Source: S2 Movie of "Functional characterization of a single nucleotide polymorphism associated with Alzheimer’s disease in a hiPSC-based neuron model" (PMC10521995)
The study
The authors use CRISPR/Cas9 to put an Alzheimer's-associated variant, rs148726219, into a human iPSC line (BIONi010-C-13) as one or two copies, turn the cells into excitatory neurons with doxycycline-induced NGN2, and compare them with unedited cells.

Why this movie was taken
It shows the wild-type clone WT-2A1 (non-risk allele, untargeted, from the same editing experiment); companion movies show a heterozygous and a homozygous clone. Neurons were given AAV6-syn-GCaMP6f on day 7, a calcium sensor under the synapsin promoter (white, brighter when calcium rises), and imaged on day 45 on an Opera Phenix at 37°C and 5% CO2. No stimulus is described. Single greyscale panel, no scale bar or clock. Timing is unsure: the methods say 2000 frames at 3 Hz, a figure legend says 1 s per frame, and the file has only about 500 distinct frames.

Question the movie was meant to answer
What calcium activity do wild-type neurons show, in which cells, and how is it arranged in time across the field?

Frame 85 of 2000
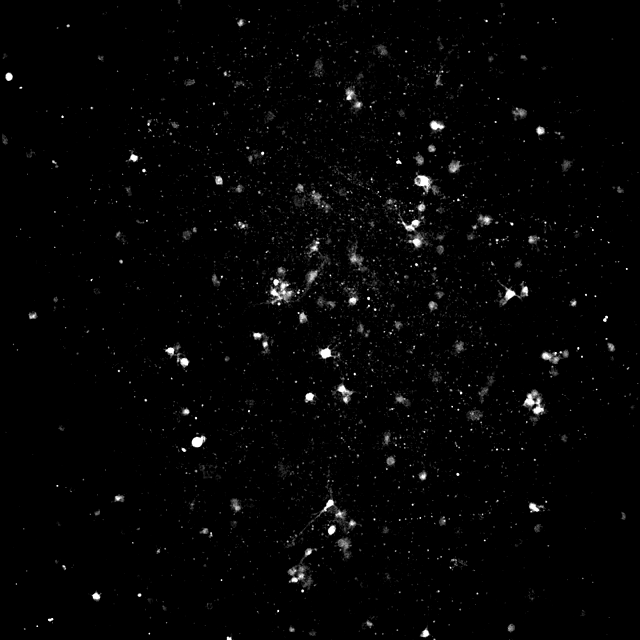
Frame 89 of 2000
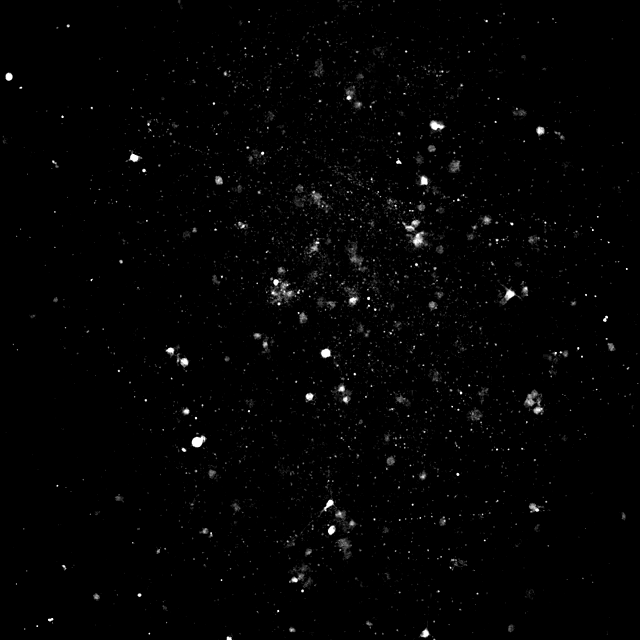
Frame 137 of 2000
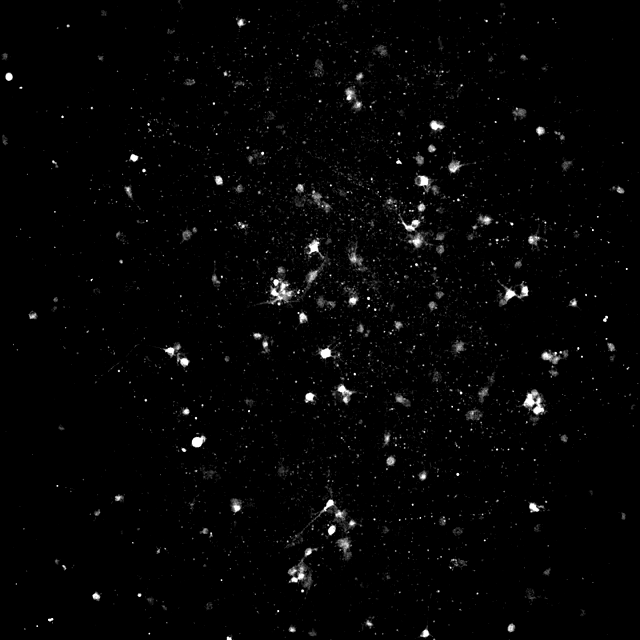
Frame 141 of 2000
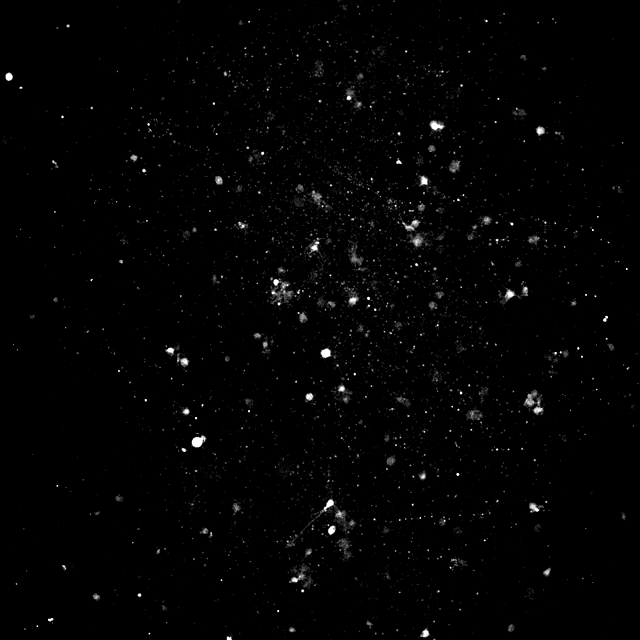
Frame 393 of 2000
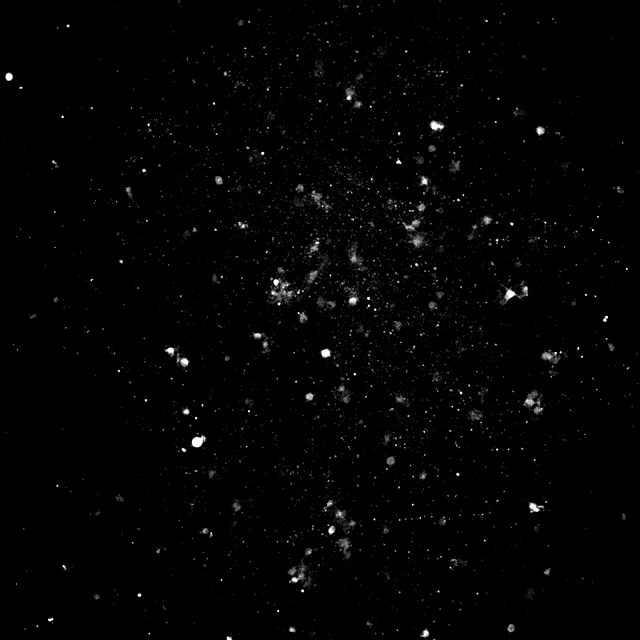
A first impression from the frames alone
One neuron runs a square-wave calcium clock that speeds up while its duty cycle stays nearly constant. The notes log 11 plateaus with onsets near frames 85, 281, 477, 681, 889, 1073, 1257, 1433, 1581, 1729 and 1873. Successive intervals are about 196, 196, 204, 208, 184, 184, 176, 148, 148 and 144 frames. Plateau length shortens from about 60 to 36 frames, so on these times the cell stays on for roughly a quarter to a third of each cycle. The sheets show it lit at 89, 115, 137, 286, 514, 685, 713, 913, 1084, 1255, 1597, 1753 and 1882, and dark in most other samples. On and off phases shrinking together suggests a whole oscillator speeding up, rather than just easier triggering or faster clearance. Bistable membrane plateaus (persistent sodium or L-type calcium current ended by slow adaptation) or store-driven oscillation are guesses. Synapsin-driven expression favours a neuron but does not prove it.

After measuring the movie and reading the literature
One neuron's slow calcium on-off rhythm speeds up
One isolated neuron switches between a bright high-calcium state and a dark low-calcium state eleven times, its cycle shortening by about a quarter; one cell in another clone does much the same, but most cells in the neuron's own field do not speed up, and the cause is untested.

Not tested, and not testable from these movies: what drives the rhythm, and why it quickens. There is no voltage, drug, identity stain or dark interval.

What is seen is clear. Near the sparse left edge of the wild-type culture, one soma of 162 active spots switches between a dim and a bright state, eleven plateaus of eleven reported. The cycle shortens from about 198 to 147 file frames, on-time from 53 to 37, off-time from 145 to 111, and the lit fraction stays between 0.23 and 0.29. A bleaching-proof local threshold gives the same. Focus and drift do not explain it, nor does a faulty clock: only 28 of 87 spots in the same field shorten their period.

Two parts of the reader's account fail or weaken. The square top is partly clipped display; unclipped rim pixels jump, sag to about half, then collapse. And on and off phases do not shrink together throughout: over four cycles off-time lengthens while on-time shortens, and after detrending they are uncorrelated. Constant duty does not show one scaled oscillator.

One comparable cell exists in the homozygous clone (1 of 150 spots), less regular, and it speeds up from 86 to 60 frames; none of 177 in the heterozygous clone. My first draft inferred a culture-wide, recording-related quickening. The systematic count narrows this. On-times shorten in 53/87 wild-type, 71/82 homozygous and 103/104 heterozygous spots, but periods in 28/87, 51/82 and 97/104, the last being essentially one synchronised network. A recording-related cause is possible (about 40 %), as is a drift private to the cell.

The wild-type cell scarcely responds to bursts when dark. Its onsets lean towards bursts (p 0.03-0.07), the homozygous cell's more firmly (p 0.002), and offsets show no clear locking. Network timing of onsets is thus not excluded, and autonomy is not shown.

The most economical reading is a rare plateau-bursting neuron. The nearest work opened, on mouse layer 6b, found two regular cells with 8.5-35 s bursts at 0.01-0.03 Hz, matching if 3 Hz is right. Chronic GCaMP, chelation and calcium stores remain alternatives. The source paper shows only population synchrony. What is left as new is small: two human NGN2 cells with this rhythm and a shortening cycle. The next test is to repeat with dark intervals and another indicator, then block synapses, sodium channels, L-type channels and stores.

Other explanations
1) Cell-private rate drift, about 40 %: supported by WT period shortening in only 28/87 spots; weakened by the second accelerating cell in HOM. 2) Indicator-induced abnormal oscillation (15-20 % as main cause): AAV6-syn-GCaMP6f from day 7 to 45; chronic GCaMP6m gives wider and occasional ultralong events (PMC9699699) and calcium-chelating dye induces 10-100 s spikes (PMC2835761). Against: only 2 of 489 spots do this. 3) Store-driven slow oscillation (about 15 %): striatal events, median 18 s, resist TTX (PMC3893197). Against: edges within 1-2 samples and regularity. Not excluded. 4) Network-driven up-state (about 5 %): WT onset locking is borderline (p 0.068 and 0.026 by two versions of the test; 11 onsets); HOM onset locking p 0.002. Most bursts do not trigger a plateau; offsets show no clear locking (p 0.10 and 0.53 WT, 0.48 HOM). Network input may help time onsets, so cell-autonomy is not shown. 5) Glial or dying cell (about 5 %): angular body with short processes and syn promoter favour a neuron; identity unproven. 6) Focus, drift, splice, time-base error (<2 %). 7) Reader's single scaled oscillator: not shown; equal percentage drifts in separate on and off processes give the same duty, and cycles 1-4 move oppositely.

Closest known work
Nearest: PMC4908144 (opened in passages), slow intrinsic bursting/plateau neurons in mouse layer 6b; 2 very slow regular cells, 8.5-35 s bursts at 0.01-0.03 Hz. Same: rare, regular, on-off, similar time scale if 3 Hz. Differs: mouse slice electrophysiology, those two cells excluded from its analysis, no speeding-up in the passages read. New here: the same kind of rhythm in 2 human NGN2 culture cells, with cycle shortening. Others opened in passages: PMC9699699, chronic GCaMP lengthens and distorts transients, no regular on-off rhythm in those passages; PMC2835761, irregular 10-100 s spikes induced by chelating dye; PMC3893197 and PMC6927941, TTX-resistant striatal store oscillations; PMC11452489, plateau depolarisations with about 0.36 s calcium half-width; PMC6946540, blue-light effects over hours on genes and viability, not on firing rhythm; PMC7253531, human PSC neurons, no such cell in passages returned. Abstract only: PMC8263059, PMC10288323 (Aplysia plateau pacemakers). Ten title/abstract searches found no human NGN2 neuron of this kind; that is not proof of absence.

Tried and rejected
My first draft leaned on all six hand-picked slow or bursting traces shortening; the systematic count does not support this as a rule in WT (on-time 53/87, period 28/87), so the claim was narrowed. First located the wrong soma (y189 x128), a neighbour with brief irregular transients. No distant pixel follows the clock. Onset-burst locking borderline in WT, offset locking absent. On-time/off-time coupling after detrending absent. Most other high lag-1 autocorrelation spots are bleaching blobs, and repeated coordinates are one tied spot. Two WT cells enter long bright states late (y201 x389, y507 x191): compatible with stress, but 2 cells only. One script failed on syntax. Limits of a check: many events last about one sample, so widths near 4 frames are coarse, and spots within a network are not independent.

